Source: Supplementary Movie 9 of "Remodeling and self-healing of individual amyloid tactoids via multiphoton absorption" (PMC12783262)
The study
The authors work with tactoids, liquid-crystalline droplets that form in an aqueous suspension of shortened β-lactoglobulin amyloid fibrils at pH 2. They expose chosen regions of single droplets to a focused femtosecond infrared laser (810 nm, ~100 fs, 80 MHz), which the fibrils absorb by a multiphoton process that heats locally ("3D-Heating"), and film the response. No cells are involved.

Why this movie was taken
It tests laser exposure of the internal structure of one cholesteric tactoid, in which fibril orientation rotates periodically. The droplet is doped with fluorescent nanoparticles (green) that align with the fibrils, giving bright and dark bands; one band spacing is the half pitch. Selected dark bands (numbers 4 and 6 in the matching figure) are exposed at moderate power, about 0.2 nJ per pulse. Single panel, side-view confocal fluorescence, in a sealed capillary. Switching between laser exposure and imaging takes 7-10 s. The movie opens with a title card; the clock is hours:minutes:seconds and the last frame reads 00:08:10. Scale bar 10 µm.

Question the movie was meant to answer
How do the droplet's bands, their spacing and its overall shape behave during and after local laser exposure?

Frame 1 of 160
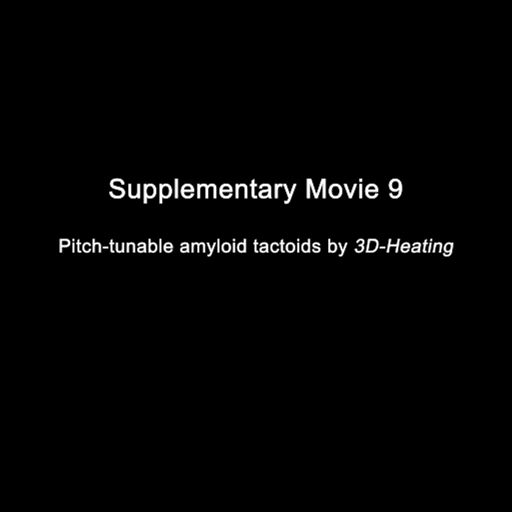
The system is a droplet of ordered protein filaments. β-Lactoglobulin, unfolded and hydrolysed at pH 2, assembles into stiff, positively charged, chiral amyloid fibrils, and once these are cut short, the suspension separates into a dilute isotropic phase and denser, aligned droplets called tactoids. In other work on these fibrils, droplet shape and order reflect a balance: interfacial tension favours a round drop, anchoring holds fibrils along the surface, and elasticity resists bending and twisting. In large enough droplets chirality wins, and the fibril direction rotates steadily along an axis, giving the cholesteric state. Nanoparticles that align with the fibrils should report this rotation as alternating bright and dark bands, each repeat being half a pitch.

The experiment asks whether heating chosen dark bands, where fibrils absorb the femtosecond pulses, changes the twist only locally or across the whole droplet, and whether the change heals. Heat might disrupt alignment, drive fibrils or water out of the exposed zone, or damage fibrils permanently; recovery and band spacing afterwards should help separate these.

The opening frame is only the title card, so the droplet's starting state is not yet visible. Its wording, "pitch-tunable", states the authors' conclusion, which the coming frames must support.

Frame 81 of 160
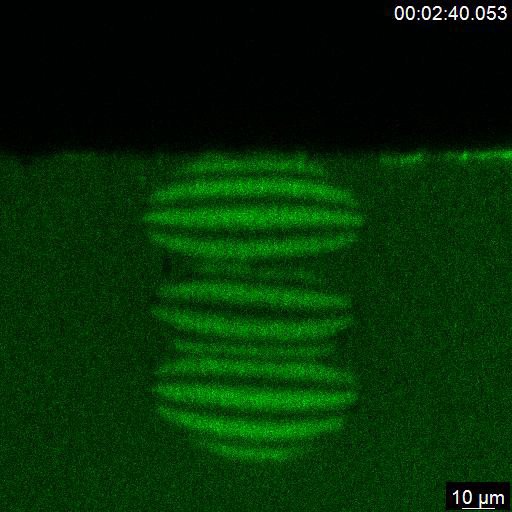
Fibril order is strongly disturbed at two levels of the tactoid, while the segments between them keep their cholesteric twist. At 2:40 the droplet spans roughly 93-95 µm from the capillary wall and is pinched at two waists, with bright bands bowing outward around them. Counting from the wall, the waists fit exposed dark bands 4 and 6, and each holds a faint, narrow bright band; the upper one looks broken.

Heating probably weakened alignment or drove fibrils out there, letting interfacial tension draw the edge inward and the layers bend to follow it. Bleached nanoparticles could add to the dimness but would not explain the pinched outline. Each exposed zone is also long for one repeat: the bright bands flanking the upper and lower waists lie about 13.5 and 12 µm apart, against 9-10.5 µm for most unexposed repeats and 6.5-7 µm at the two droplet ends. That distance is divided by the inner band into steps of only 5-7 µm. The heated band may therefore have stretched until an extra half-turn fitted inside it. Without a pre-exposure frame, neither that stretching nor the insertion can be confirmed yet.

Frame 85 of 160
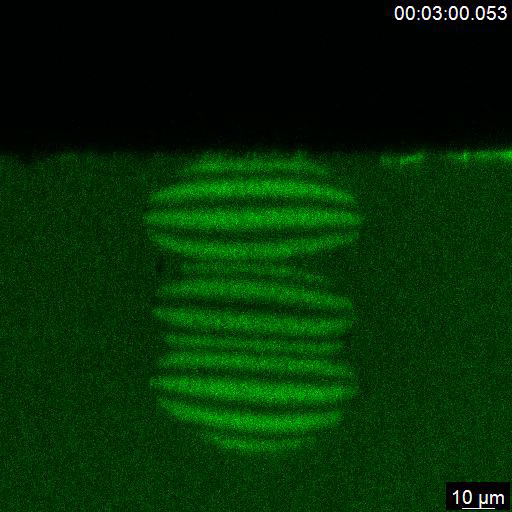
The tactoid is rebuilding cholesteric order in both waists, probably unaided: images come every 5 s, leaving no room for the 7-10 s laser switch, so this is relaxation rather than ongoing heating. In the lower waist the faint inner band brightens and widens from about 50 to 55 µm, approaching its neighbours. In the upper waist, the broken fragments join into one thin, tilted band. That resembles a layer defect healing as fibrils realign, although one edge stays notched.

Everything beyond the upper waist moves toward the wall, the middle segment by about 1.2-1.6 µm and the far segment by about 1.5-2.2 µm, while the wall-side bands stay put, so the droplet truly shortens. Most of the give is in the upper waist, whose flanking bands close from about 13.5 to 12 µm; those flanking the lower waist stay about 12 µm apart even as it fills sideways. Interfacial tension probably drives this, with the more disrupted zone yielding first. No band disappears, and the inner bands strengthen, the upper one most, which favours an inserted half-turn over bleaching, though returning fibrils or nanoparticles could also contribute.

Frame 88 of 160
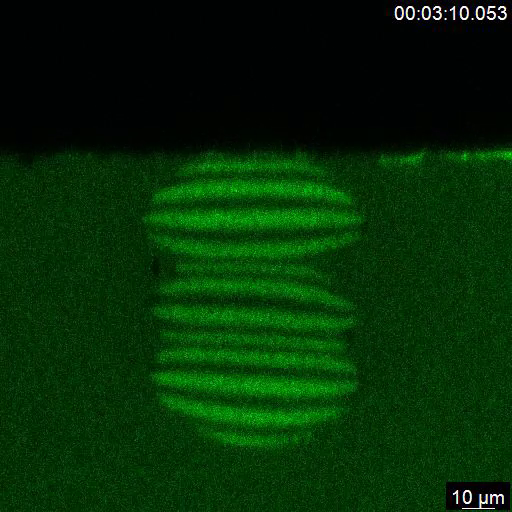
The tactoid keeps shortening, and the upper waist still gives most. In 10 s the far tip moves about 1.5 µm toward the wall, and the near edge of the middle segment travels roughly 1 µm with it, while the wall-side bands hold still. The bands flanking the upper waist therefore close to about 11 µm apart, whereas those flanking the lower waist stay near 12 µm. The unexposed repeat between the waists also narrows, from about 10.3 to 9.7 µm, so compression is already reaching twist that was not heated. Interfacial tension probably still drives this, with material settling back into the waists: the lower inner band widens slightly, to within a few micrometres of its neighbours.

The upper waist fills unevenly. Its inner band lengthens on one side, but the notch persists on the other, where the layer below bends more steeply as its centre rises and its end stays put. Cholesteric layers probably bend here because bending costs less than compressing them.

All bands remain, so the inserted repeats look stable. The inner bands did not brighten further, however, so fibril realignment may lag behind the shape recovery.

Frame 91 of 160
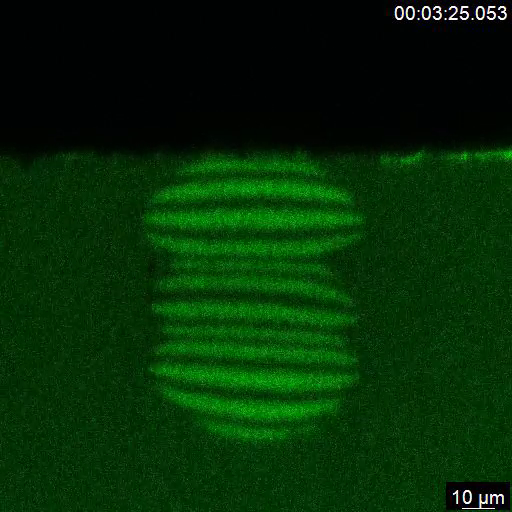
The tactoid keeps contracting along its twist axis, but the give has passed from the exposed zones to the unexposed twist beside them. Over 15 s the far tip moves about 2 µm toward the wall, no faster than before. The band on the far side of the middle segment moves just as far, but the one on its near side only half as far, so the repeat between the waists narrows from about 9.7 to 8.6 µm. The wall-side repeat next to the upper waist also narrows by about 0.6 µm. The upper exposed zone closes by only about 0.5 µm, and the lower one, near 12 µm, does not close at all. Beyond it, the layers travel almost as a unit, with repeats of about 8.5-9 µm and 7 µm at the tip.

The heated zones already hold tight repeats of 5-6.5 µm, so squeezing them further probably costs more twist energy than squeezing the wider layers between them. Interfacial tension is still the probable driver. Loss of water or fibrils could also contribute, and a single optical section cannot test whether volume is conserved.

The upper inner band straightens and lengthens, although the notch and the bent layer below it remain, so the defect is only partly relaxed. The lower inner band has stopped widening. No band is lost, and both inner bands stay dimmer than the unexposed ones, so alignment or nanoparticle content there has not fully recovered.

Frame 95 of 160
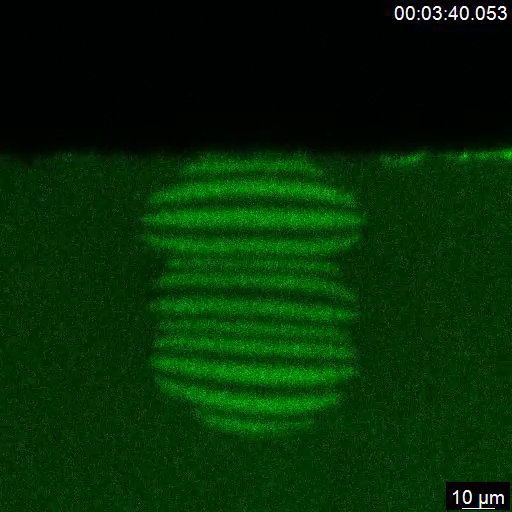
The tactoid keeps relaxing without losing twist: every band survives as both waists fill. Over 15 s the layers beyond the lower waist move roughly 1.5-2 µm toward the wall, and the middle segment about 1 µm. Neither exposed zone clearly closes along the axis; the flanking bands stay about 10.5 µm apart across the upper one and 12 µm across the lower. The shortening comes instead from small losses elsewhere, about 0.5 µm from the repeat between the waists and about 0.3 µm from each wall-side repeat next to the upper waist. The exposed repeats are already tight, about 5-6.5 µm, so compressing them further probably costs more elastic energy.

The upper zone now recovers mainly sideways. Its inner band lengthens from about 49 to 53 µm, mostly into the notch, while the drooping end of the layer below rises toward its neighbours. Fibrils there are probably realigning and flowing into the gap as interfacial tension smooths the edge. The lower inner band also widens slightly, so its earlier halt was only a pause.

Both inner bands remain dim, so outline and layer continuity are recovering ahead of band contrast.

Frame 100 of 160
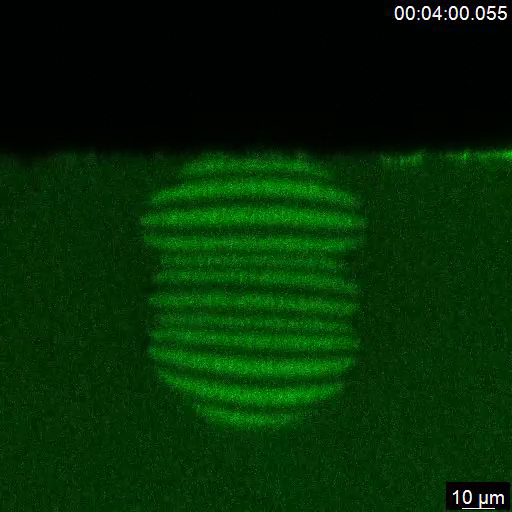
The tactoid keeps shortening, and the give is now spread over nearly all its unexposed layers. Over 20 s the layers beyond the lower waist move roughly 2-2.5 µm toward the wall. The bands flanking each waist barely change separation, while the repeat between the waists narrows from about 8 to 7.5 µm, and the wide repeats on the wall side and beyond the lower waist each lose about 0.3-0.4 µm. With the exposed layers already thin, the wider, softer layers probably take up the compression, evening out the pitch.

The outline also fills in. The upper inner band lengthens from about 52 to 56 µm and the drooping end of the layer below rises further, so that defect continues to relax. The lower waist is nearly flush with its neighbours, probably as interfacial tension smooths the edge. The heated zones thus broaden without thinning, which means they gain volume if the droplet is round in cross-section. Material probably flows or permeates in from the thinning layers, although fibrils rotating in place could also shift the bands. All bands persist, but the inner ones remain faint, so the inserted twist appears stable while alignment or nanoparticle content there still lags.

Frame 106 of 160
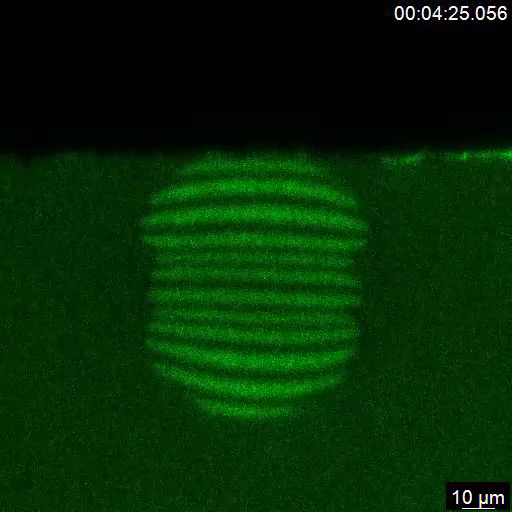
The tactoid keeps shortening and rounding without losing a band, and the unexposed repeats go on supplying the shortening. Over 25 s the free tip moves about 2 µm toward the wall, the next layers in about 1.5-2 µm, and those at the wall hardly at all, so each wide repeat along the way narrows by about 0.3-0.5 µm and the tip repeat slightly. The repeats around both waists barely change. That fits a cholesteric stack evening out its pitch, with interfacial tension the probable driver.

The upper defect is nearly healed: its inner band lengthens from about 56 to 60 µm, closing most of the notch, and the layers beside it now run almost parallel. The wall-side layers may widen by about 1 µm, as expected if volume is conserved, but this is close to measurement error. Both inner bands remain faint, so fibril alignment or nanoparticle content there still lags behind the restored layering.

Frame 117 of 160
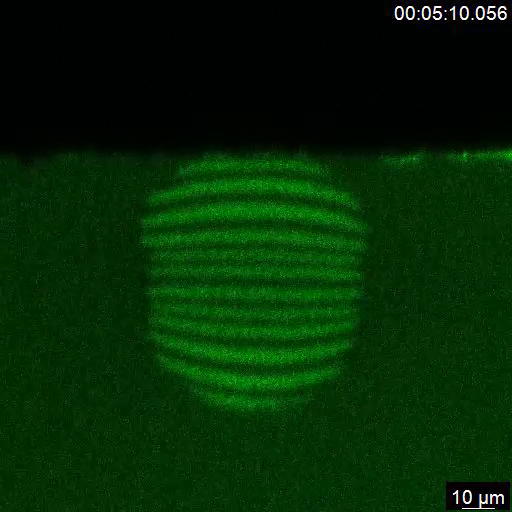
The tactoid keeps relaxing toward a smoother, shorter shape, but more slowly: the free tip moves nearly 3 µm toward the wall in 45 s, about 0.06 µm/s against 0.09 µm/s just before and 0.14 µm/s at its fastest. The wall-side layers next to the upper waist and the middle segment each shift about 1 µm. The wide repeats on both sides keep narrowing, by about 0.2-0.6 µm each, while the upper exposed zone stays near 10.5 µm and the lower one loses about 0.5 µm. Compression is therefore still taken mainly by layers that were not heated, probably because the exposed ones resist further squeezing.

The upper waist is almost erased. Its inner band lengthens from about 60 to 64 µm and nearly meets the edges of its neighbours, while the layers beside it run close to parallel. With less curvature to smooth out, interfacial tension has less left to drive, which fits the slowing. The layer on the wall side of that waist broadens by about 1 µm at most, whereas the widest layer of all stays the same.

All bands persist. Central repeats are about 5-6.5 µm and most outer ones about 7.5-8 µm, so the twist remains unevenly spaced, and the inner bands are still fainter than their neighbours.

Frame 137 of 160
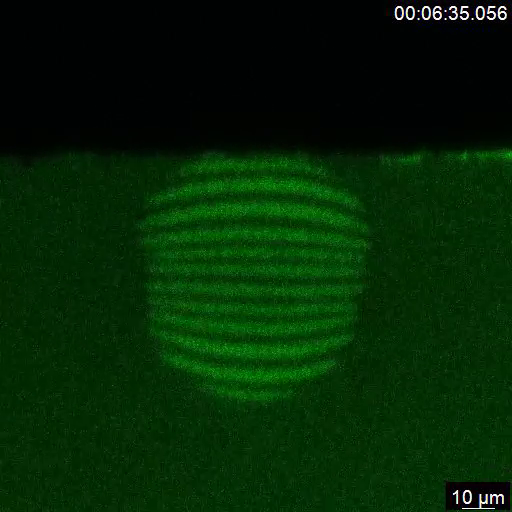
The tactoid is still slowly relaxing toward a rounder shape, and the inserted twist now looks like an ordinary part of its cholesteric stack. Over 85 s the free tip moves about 2-2.5 µm toward the wall, slower again than before, leaving the droplet roughly 76 µm long and about 70 µm at its widest. The layers nearest the wall barely move, while the middle layers shift about 1 µm. The remaining wide repeats, on the wall side, between the exposed zones and toward the tip, each narrow by a similar 0.4-0.5 µm, so the pitch is still evening out along the whole stack. The band at the tip shortens at its ends, as expected if interfacial tension is also rounding the free end.

The upper defect appears healed, with its inner band spanning nearly the full width. Both inner bands now approach their neighbours in brightness, largely because those neighbours have dimmed. Fibrils and nanoparticles are probably mixing or realigning across the centre, though bleaching could contribute.

All bands survive. Central repeats, about 5-6.5 µm, look more even, but most outer ones remain wider, so pitch has not fully equalised.

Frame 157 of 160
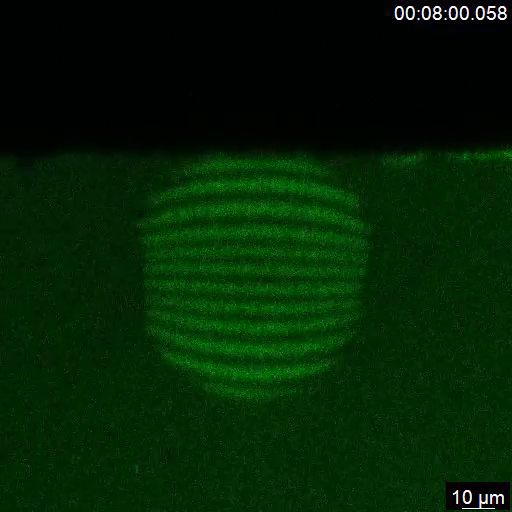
The tactoid has almost settled, and the twist it gained is holding. Over 85 s the free tip and most layers move toward the wall by less than 1 µm, against 2.5-3 µm at the tip over the previous 85 s. Meanwhile the middle and lower flanks spread sideways by about 2 µm, filling the last hollow in the outline. Widening as the droplet shortens is what slow flow at nearly constant volume would give, with interfacial tension the probable driver.

All twelve bright bands persist, over five minutes after the waists were first seen. Losing a half-turn would require a defect to cross the droplet, a probable barrier that keeps the inserted layers trapped. Central repeats stay near 5.5-6 µm and outer ones near 6.5-7.5 µm, so the pitch is shorter but not fully even. Without the pre-exposure state, insertion remains an inference.

The inner bands now match their neighbours, but the outer bands and surroundings dim too, so bleaching explains part of that.

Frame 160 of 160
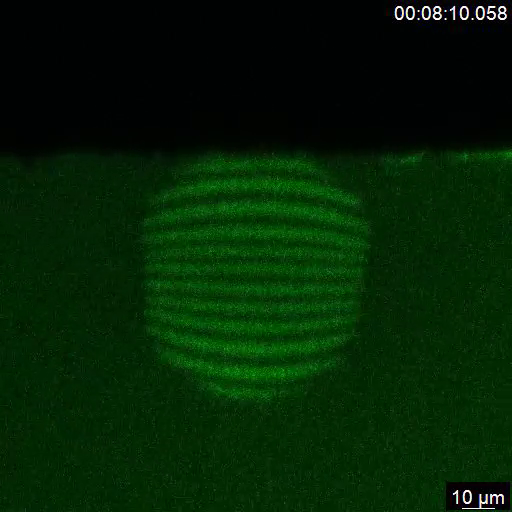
The tactoid does not measurably change over these last 10 s: all twelve bright bands remain, and shifts in their position or edges are no larger than the flicker between images. That fits the slowing already seen, but 10 s is too short to show that relaxation is complete.

The droplet ends about 75 µm long, down from roughly 95 µm when the waists were first seen, with nearly straight flanks rather than a fully round outline. Resistance of the cholesteric layers to bending and compression, together with contact at the wall, probably balances interfacial tension here. Central repeats are still tighter than most outer ones, so the tactoid is more likely in a long-lived, trapped state than at its preferred pitch.

The surviving, continuous bands argue against lasting loss of fibril order in the exposed zones. They support a shortened pitch after exposure, although laser-induced insertion of half-turns remains inferred without the starting state.

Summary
Β-Lactoglobulin amyloid fibrils are stiff and chiral, so in a cholesteric tactoid their direction rotates along an axis. Aligned nanoparticles report this rotation as bands, each repeat being half a pitch. Droplet shape balances interfacial tension against anchoring and fibril elasticity (PMC6718687), and here also contact with the capillary wall.

At 2:40, the first droplet image in the movie, the tactoid was about 93-95 µm long and pinched at two levels that fit exposed bands 4 and 6. Each waist held a faint, narrow inner band, probably an extra half-turn. The upper exposed zone closed along the axis from about 13.5 to 11 µm by 3:10; the lower one stayed near 12 µm. From then on the exposed zones hardly thinned. They filled sideways while the unexposed repeats narrowed, and both waists had largely filled by 4:00. The upper, tilted defect had nearly closed by 5:10. The tip moved fastest, about 0.14 µm/s, near 3:10-3:40 and then slowed steadily. By 8:10 the droplet was about 75 µm long with continuous layers. Interfacial tension probably drove this relaxation, while the cholesteric layers resisted compression and kept all twelve bright bands.

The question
The movie answers partly. It clearly shows relaxation after exposure: waists fill and the droplet shortens while keeping twelve bright bands (frames 88, 100, 117 and 160). Mean band spacing falls from about 7.9 µm at 2:40 to 6.3 µm at 8:10, so the half pitch shortens across the droplet, though unevenly. The repeat between the waists falls from about 10.7 to 6.3 µm and most outer ones from 9-10 to about 7 µm. Repeats inside the exposed zones are 5-6.5 µm from early on and stay there. The clock starts at 2:40 and only the title card precedes it, so the movie does not show the droplet before or during exposure. It therefore cannot itself establish that the laser inserted the two inner bands, nor how the waists formed. The authors' caption says that a 10-band droplet became a 12-band one, with local order melting and the half pitch expanding under exposure. The over-long exposed zones at 2:40 fit that account.

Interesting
First, the droplet may flow without losing volume. Assuming circular cross-sections, band widths and spacings give volumes within about 5% from 2:40 to 8:10. The pitch would then shorten by layers thinning and spreading, rather than by drying. Confidence is moderate; three-dimensional stacks over time would test it.

Second, the exposed zones supply little of the shortening. After 3:10 the stack loses about 14 µm, almost all from unexposed layers. The upper inner band widens from about 41 to 67 µm, yet its zone thins far less than that. The same circular assumption suggests each exposed zone gains roughly a third in volume while unexposed layers lose some. Material may pass from one to the other, or fibrils may rotate so that the bands shift past the material. I am confident of the spacing changes, less so of the transfer. Tracking single particles across bands would separate these.

Third, the extra twist may be trapped because removing it requires a defect to cross the droplet. In other amyloid droplets, dislocations are costly and usually expelled (PMC6718687), so layers that span the whole droplet could persist. Confidence is low to moderate; filming for hours, or reheating one zone, would show whether bands disappear.

Fourth, a small patch beside the upper waist is darker than the surroundings from 2:40. It drifts outward about 4-5 µm as the waist fills and fades after 3:25. It could be bleached or depleted nanoparticles, or a scrap of ordered fibrils in the dark orientation. Confidence is low; label-free polarized imaging and exposing nanoparticles without fibrils would help separate these.

